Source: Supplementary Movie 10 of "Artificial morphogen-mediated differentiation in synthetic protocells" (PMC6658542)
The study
The authors use acoustic standing waves to form square arrays of coacervate micro-droplets from a cationic polymer (PDDA) and ATP, stuck to a PEGylated glass base. The droplets start without a membrane. The authors then expose them to gradients of two negatively charged additives, called artificial morphogens: the surfactant SDS and the polyoxometalate POM (sodium phosphotungstate). No living cells are present.

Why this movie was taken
It is one of a series with opposing gradients at different SDS : POM ratios. Here the ratio is 1.0 (50 µL of each, 50 mM stocks). With the sound field off, SDS is injected at the left edge of the chamber and POM at the right, almost simultaneously, about 10 mm from the viewing window. It is a single-panel, greyscale optical microscopy view without fluorescent colour. Droplets start about 68 µm wide, with centres about 110 µm apart. No clock or scale bar is visible in the first and last frames; the frame interval is not known here.

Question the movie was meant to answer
Does the appearance of the droplets change over time under the two gradients, and does any change depend on position along the left-right axis?

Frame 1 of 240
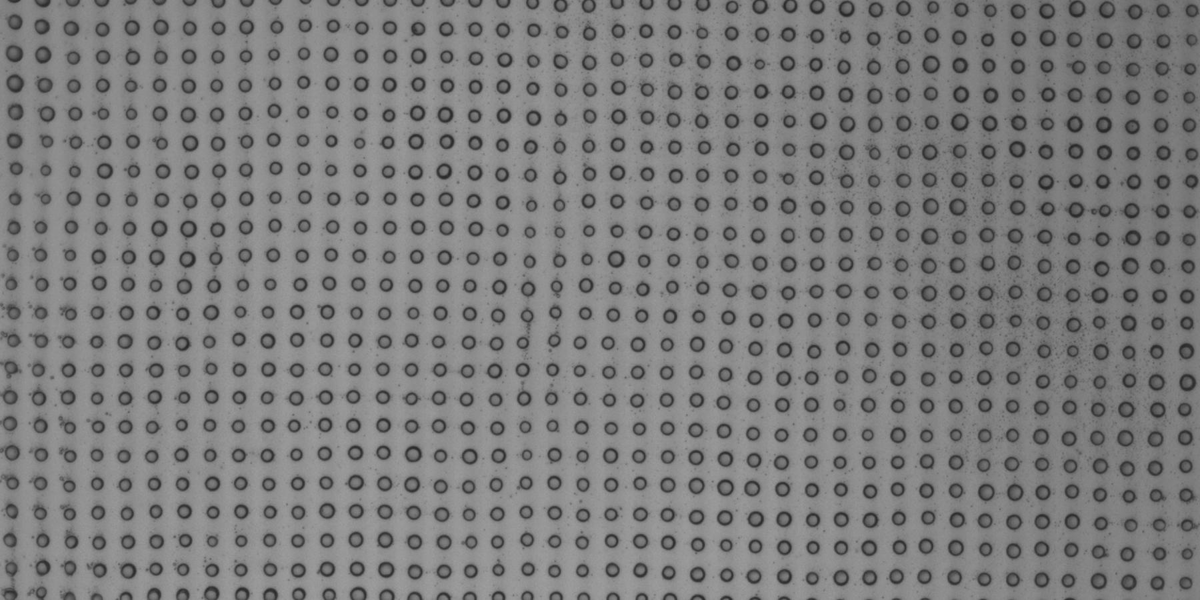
Each droplet in this array is a protocell without a membrane: a liquid, polymer-rich phase that forms when cationic PDDA binds multivalent, anionic ATP and releases their small counter-ions. Nothing here is alive. Charge pairing and interfacial tension hold each body together, while its open boundary lets solutes in. The acoustic field collected the droplets at its pressure nodes, and adhesion to the PEGylated glass now keeps them there with the sound off.

The experiment tests whether two opposing chemical signals can make identical protocells differ by position. SDS, from the left, and POM, from the right, are both anions that can compete with ATP for PDDA. In earlier coacervate work, POM rebuilt such droplets into vesicles with a POM/PDDA shell and a watery interior; SDS could also complex the polymer, probably with a different outcome.

At this point the population looks undifferentiated. Droplets on both sides are round, with smooth, evenly grey interiors, and their dark rims are probably refraction at the coacervate–water interface rather than a membrane. Modest size differences and scattered tiny droplets or particles, denser toward the right, probably date from assembly. Neither morphogen has visibly acted, consistent with sources some 10 mm away, although a still frame cannot exclude early, invisible uptake.

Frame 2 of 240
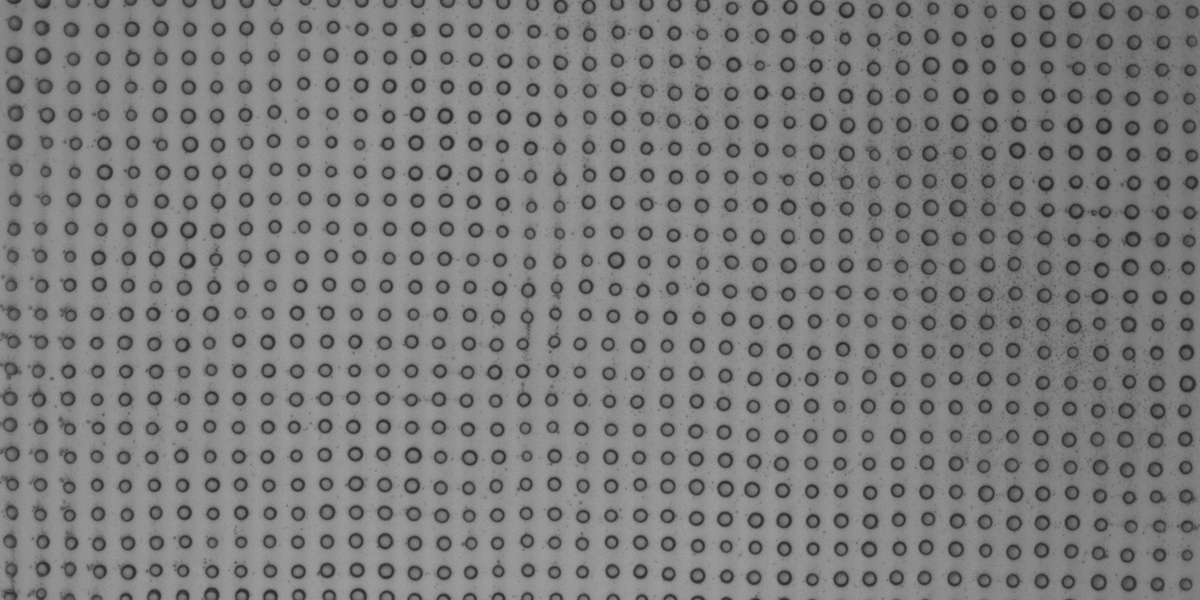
The protocells have not visibly responded yet. Droplets on the SDS-facing and POM-facing sides keep the same diameters, smooth interiors and dark rims. Even the smallest ones, which should show dissolution or restructuring early because of their high surface-to-volume ratio, look the same. No neighbours have fused, and the spacing between droplets holds with the sound off, which fits continued adhesion to the glass. The very slight displacement is shared by the whole array, so it is probably movement of the sample or camera rather than droplets migrating.

Either too little of each additive has reached this window, or any exchange with ATP inside the droplets is still too small to alter their optical contrast. Pure diffusion of small ions across 10 mm would take many hours, so injection-driven or convective flow will probably help set when each front arrives. This frame pair serves as a second baseline.

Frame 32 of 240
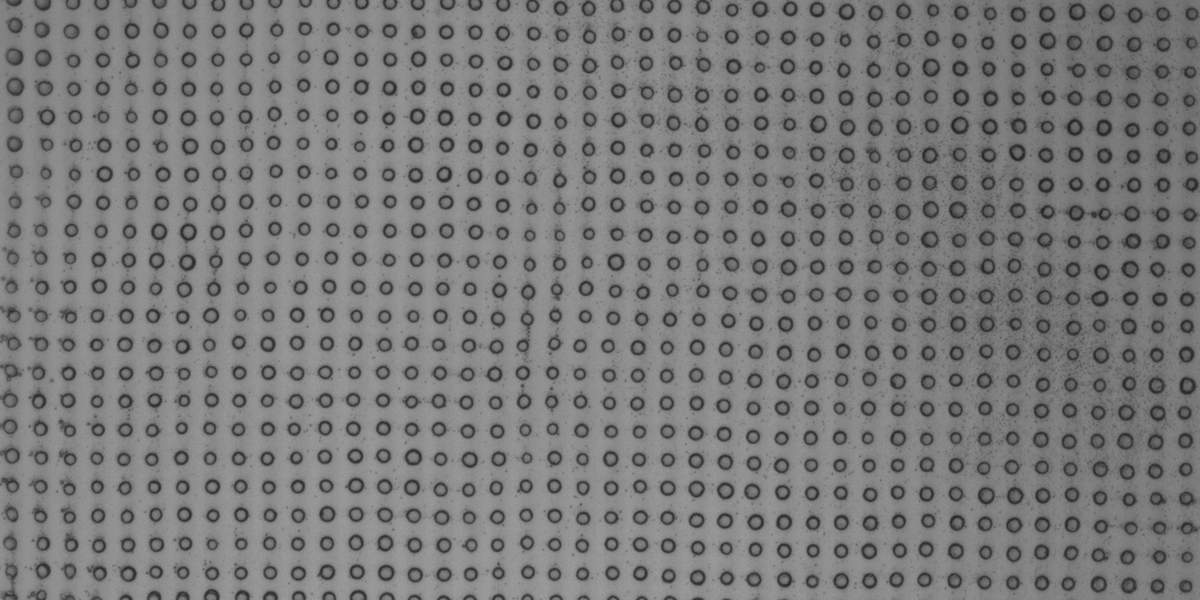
The anchored protocells still show no internal response to either morphogen. Droplets facing the SDS and POM sources keep their diameters and uniform interiors, with no fusion or internal cavities. Their outlines, however, have become slightly less round since the start, most visibly in the last few columns facing POM, where several look angular. A thin POM/PDDA skin starting to stiffen the interface could do this, as could uneven contact with the glass. The effect is small and fainter irregularity appears across the array, so POM's arrival remains a guess.

The fluid between droplets also changes: fine particles become more distinct or more numerous, by roughly a third, in the diagonal speckled band on the POM-facing side. The sparser particles on the SDS-facing side increase by a similar proportion, so the simplest explanation is that tiny coacervate droplets left suspended after assembly are settling into the focal plane now that no sound field traps them. POM complexing free PDDA into insoluble particles would be expected to favour its own side, so it is less likely. My first note's assembly-debris explanation may cover the particles' origin, but not their continuing build-up.

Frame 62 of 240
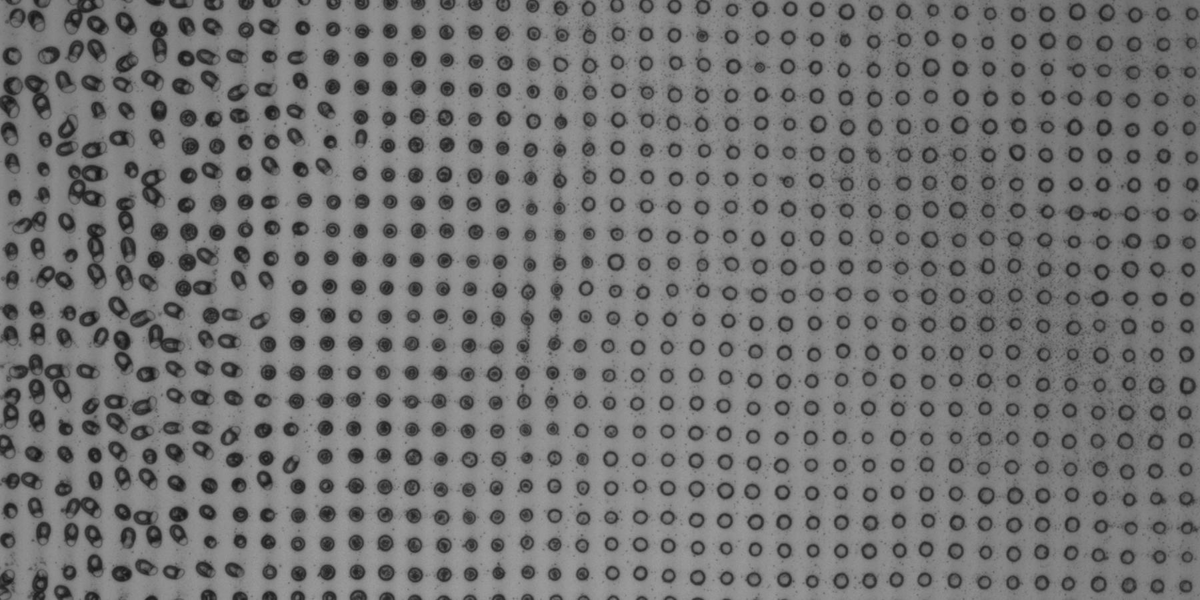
The protocells restructure in two steps, each sweeping away from the SDS source. In the first, interiors turn dark and granular with small pale inclusions, beginning at the SDS-facing edge and advancing to about mid-array. A competing anion is probably displacing ATP from PDDA, so the uniform liquid separates into dense complex and watery pockets that scatter light. Small droplets often turn before larger ones nearer the source, as expected if uptake scales with surface-to-volume ratio.

The second step trails by about a dozen columns: the darkened bodies elongate into a dense part with a clear lobe and shift off the lattice. Pockets probably coalesce, and water drawn in osmotically bulges from a stiffening skin, loosening adhesion to the glass.

The sweep's direction suggests SDS, but the forms point elsewhere. In the authors' SDS-only runs, droplets near the source turn nearly opaque and stay round on their sites, whereas POM-only runs give this granular-to-lobed sequence. There too the change began at the edge opposite the stated POM injection side. Dilute POM may therefore already be acting here, with SDS helping or triggering it; the frames cannot apportion the two. Droplets on the POM-facing side still have open interiors.

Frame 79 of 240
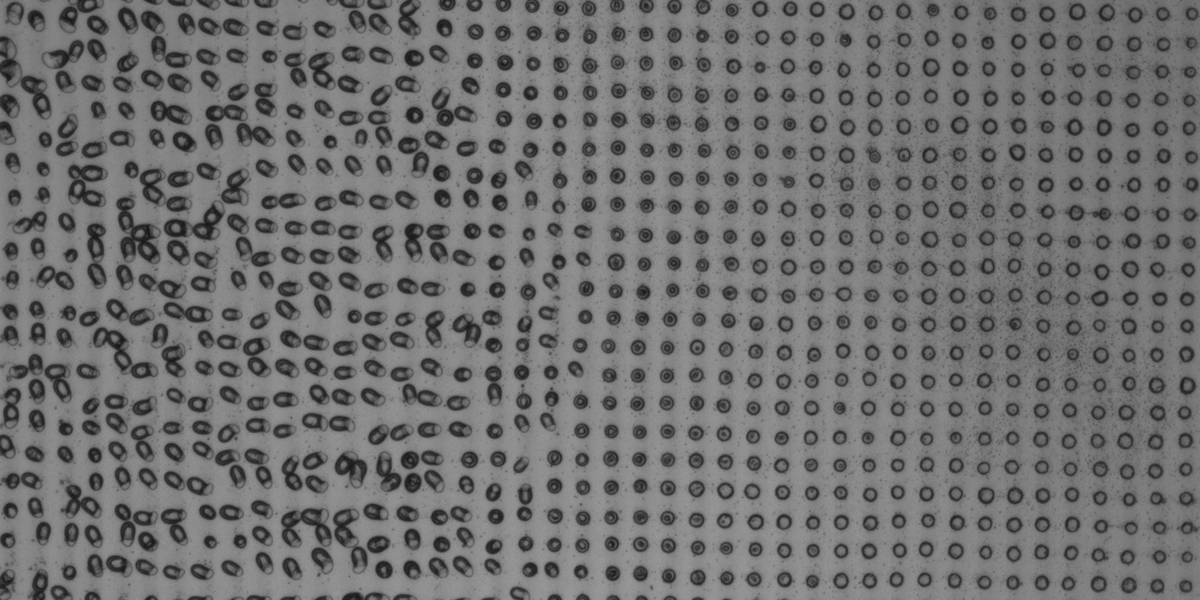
The restructuring keeps advancing through the array: granular interiors now reach about five to seven columns farther from the SDS source, and lobing five to eleven, least in the upper rows. Lobing has thus temporarily closed some of the gap. Small droplets again respond ahead of larger neighbours, some turning dark and others lobing early, which supports uptake scaling with surface-to-volume ratio.

Before lobing, many granular interiors resolve into a dark body around one larger pale centre, which fits pockets coalescing. The change to an elongated body is then abrupt, and the shape barely alters afterwards. Even touching neighbours show no clear fusion, so a PDDA complex, with POM, SDS or both, has probably set into a gel-like or solid skin rather than remaining liquid.

Newly formed clear lobes mostly point away from the SDS source. Perhaps the SDS-facing side stiffens first and the inner water breaks out through the softer far side, though flow tilting loosened bodies could produce the same bias.

Most droplets on the POM-facing side keep open interiors, but a few of the smallest near its edge gain a central speck or ring, well ahead of the main front. Their small size, or POM arriving from that side, could explain this.

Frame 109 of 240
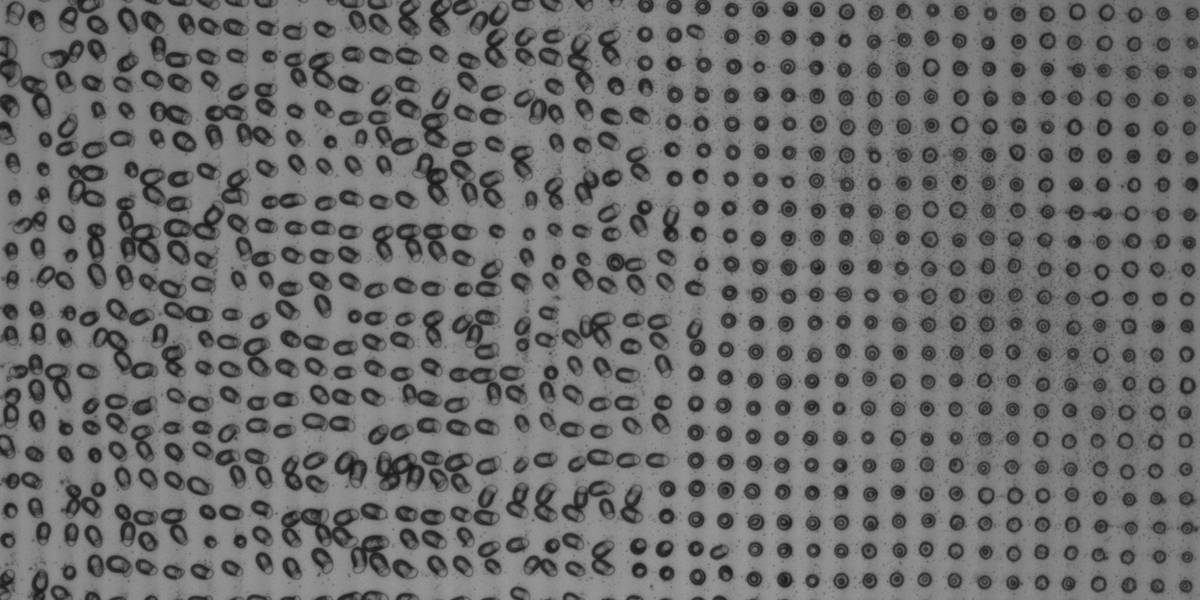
The two steps of the response are now separating: early restructuring races ahead while lobing slows. Interiors gain an inner ring or speck almost to the POM-facing edge, ten or more columns farther than before, but lobed bodies advance only about four to seven columns, in more frames than their previous advance took. Lobing may need a higher dose, a longer exposure or a softer wall. A front thinning as PDDA binds it would give this gap, and so would rising POM that begins internal restructuring but stiffens the wall.

At the lobing front, ringed droplets first become compact and dark, then turn into elongated two-part bodies within a few frames. One stays a bullseye while its neighbours lie elongated, perhaps the same structure seen end-on. My earlier softer-far-side idea therefore looks less certain: the clear compartment may grow upward unseen, then topple as adhesion weakens, with slow flow biasing the fall.

Droplets nearest POM remain round, although more than half now hold a ring or speck and the larger ones lag with open centres. No separate continuous front advances from that side.

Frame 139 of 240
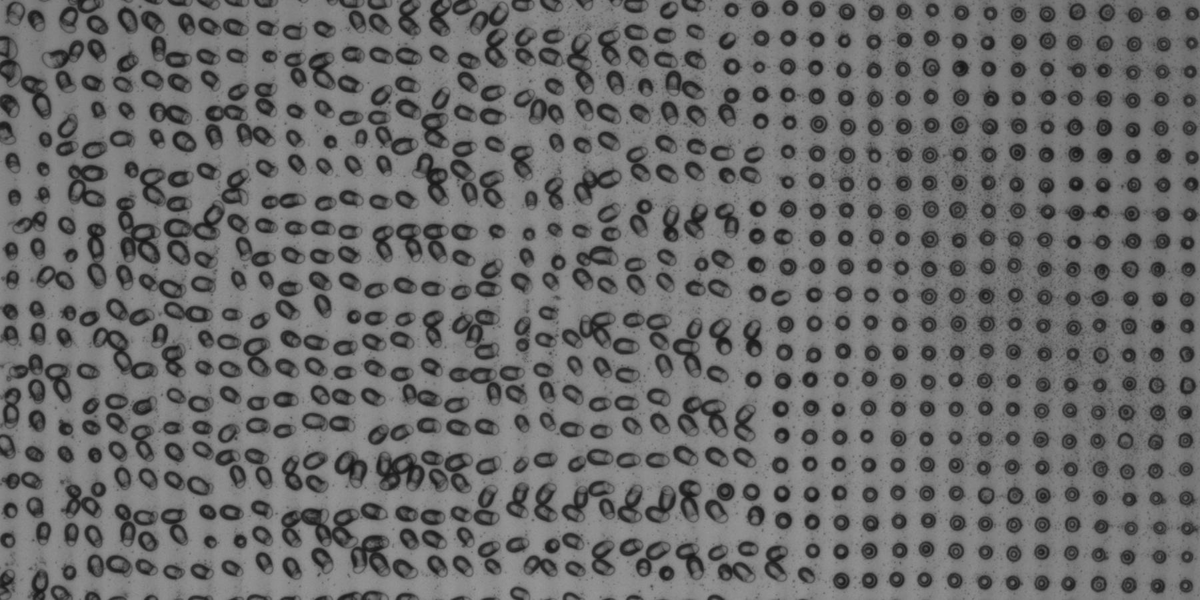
The first response now covers virtually the whole population: the larger droplets nearest the POM source, which were still open-centred, have gained inner rings or dark interiors. They stay round. Some upper droplets near the POM-facing edge darken early. Low SDS or incoming POM could drive these changes: in the authors' single-additive runs both produced internal rings or compartments, so a ring alone does not identify the additive.

Lobing keeps slowing, gaining only about three to four columns over the same number of frames as before. Its lag has also stretched: droplets at the present front took several times longer to pass from first internal change to lobing than those near the SDS edge did. Dilution and binding by PDDA, or walls stiffened by POM, could cause this. Just ahead of lobing, inner rings and central specks give way to a thick dark wall around one clear centre, consistent with internal pockets merging into a single lumen.

The lingering bullseye darkens and then lies elongated beside its neighbours, which favours toppling, although late lobing would look similar. Already-lobed bodies hardly change, supporting a set, gel-like complex.

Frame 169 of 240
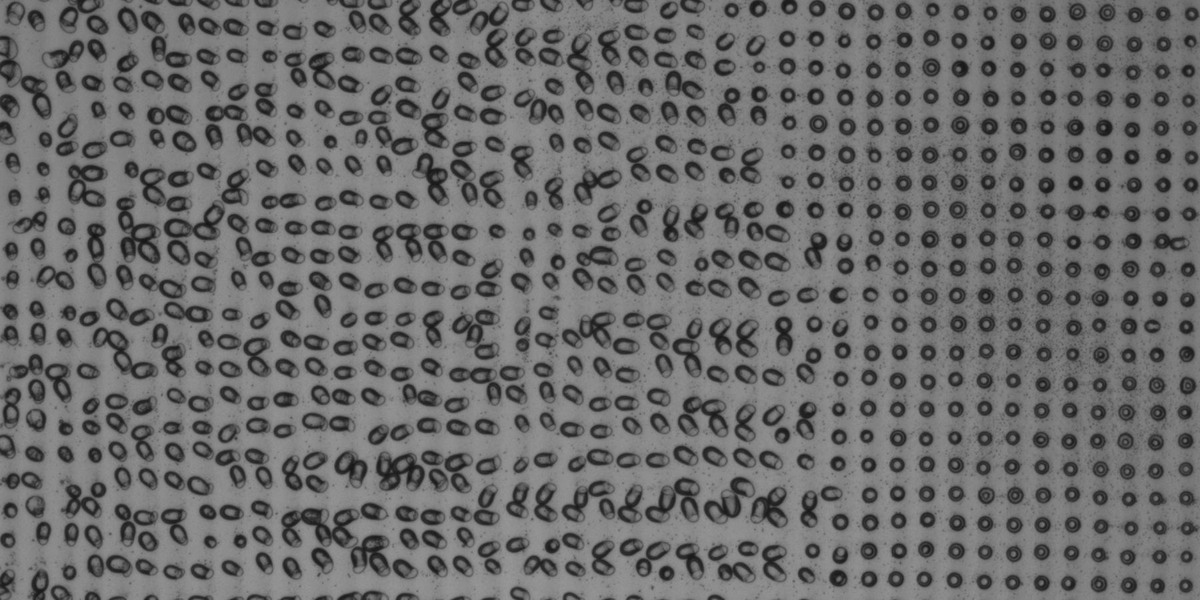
Lobing is close to stalling: it gains only about two to four columns in the middle and lower rows and essentially none in the upper rows. Its precursor still spreads, as concentric rings well ahead give way to thick walls around one clear lumen. Internal pockets thus keep merging where the body does not yet deform, so lumen formation and lobing have different requirements, whether of dose, exposure time or wall stiffness.

At the front, the lumen first slips off-centre, leaving a dark crescent, and the body then lies elongated beside its lattice site. That sequence favours a two-part body tilting as adhesion weakens, though one-sided bulging of a softer wall would look similar. Touching bodies still do not fuse.

Near the POM source, two small droplets elongate far ahead of the main front, while others darken or keep rings and stay round. The high surface-to-volume ratio of small droplets may let them lob where larger ones do not; without labels the additive responsible cannot be named. No continuous front advances from that side.

At the opposite extreme, next to the SDS source, a few already-lobed bodies change again, one rounding out with a thinner wall. Their complex is therefore not everywhere fully set, and further water entry probably inflates them.

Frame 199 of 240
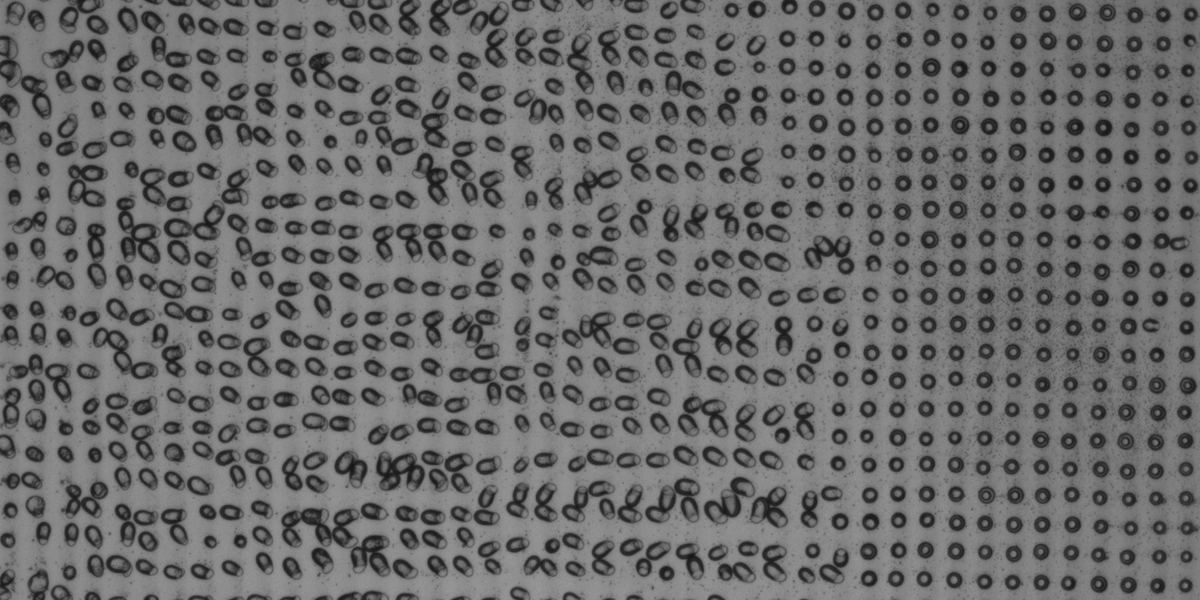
The protocell array is settling into a fixed pattern: lobed, displaced bodies toward the SDS source and round bodies toward POM, with a boundary that barely moves. Only a handful of front droplets go over to the elongated form, nearly all within about the first fifteen frames, and the front then stays almost still. Two of them swing against already-lobed neighbours and keep separate outlines, again fitting a set, gel-like complex.

Beyond the boundary, internal merging outlasts deformation. Several concentric-ringed droplets resolve into a thick wall around one clear lumen without elongating, though some bullseyes remain near POM.

Depletion of the additives could explain the stall, but high POM opposing expansion fits the forms well. In related POM gradients, vesicles near the injection point were contracted and those farther away swollen, explained by high ionic strength near the source and dilution by binding farther off (PMC6941959). Round bodies toward POM and lobed ones away from it follow the same order, but shape alone cannot show wall composition.

Close to the SDS source, a small round body slowly widens and its wall thins, so limited swelling continues behind the stalled front.

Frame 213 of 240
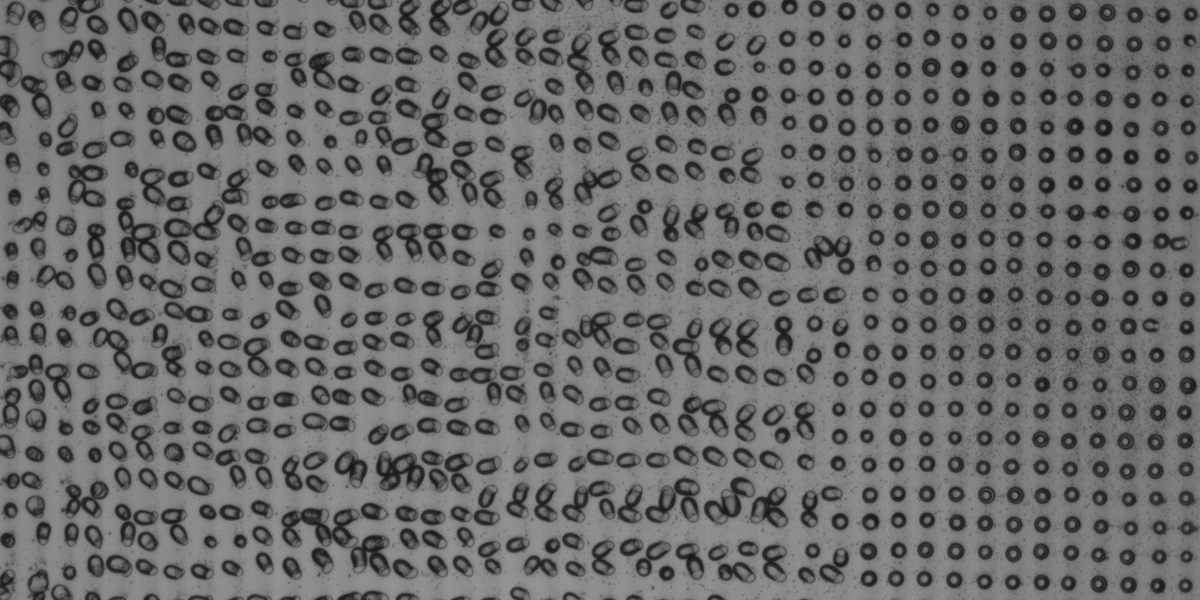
The protocell pattern has essentially stopped changing: no droplet clearly crosses the boundary between lobed and round bodies, and nearly all lobed ones keep their shapes and contacts. The exception is the small round body near the SDS source, which continues to widen slightly. Earlier in the movie, an interval this long was enough for the front to advance, so lobing itself has probably arrested. Internal merging seems to have slowed too, since bullseyes near the POM source keep their concentric rings.

A few round, thick-walled bodies persist among elongated neighbours that should have met similar doses. They may be two-part bodies still standing upright and seen end-on, or droplets whose walls set before they could lobe, so local dose alone may not decide the final shape.

The stability fits the additives being used up by PDDA, walls setting into a gel-like state, or high POM holding the far-side vesicles contracted. Stillness alone cannot separate these, and it does not exclude continuing, optically invisible ion exchange.

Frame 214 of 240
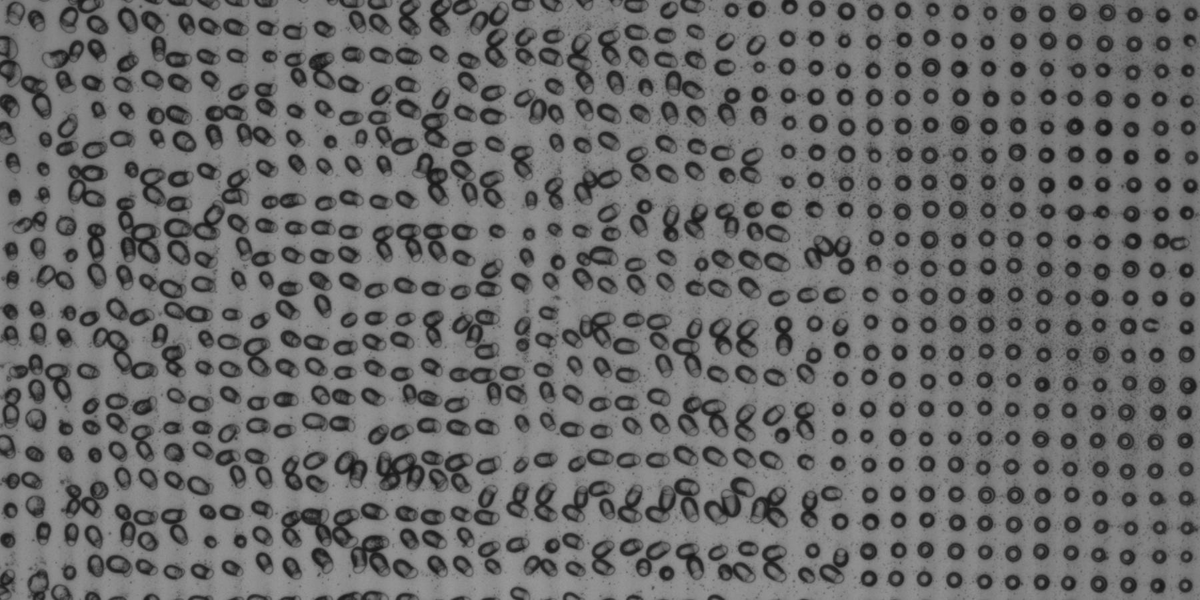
The protocells do not visibly change over this single-frame step. Lobed bodies keep their shapes, orientations and contacts, and the round bodies toward the POM source keep their lumens or rings. One frame is too short to test for slow change, so it only extends the arrest already noted.

The static lobed bodies do suggest a refinement. I called their larger part dense, but in many it looks like a thick, dark wall around a paler interior, closed at one end by a thin-walled clear compartment. They could therefore be the round, lumen-bearing form with a blister or opening at one end, where the wall was probably thinnest, although refraction through a solid curved body could also brighten its centre. The thin caps neither swell nor collapse here, so any osmotic inflow has probably balanced or is too slow to show between frames.

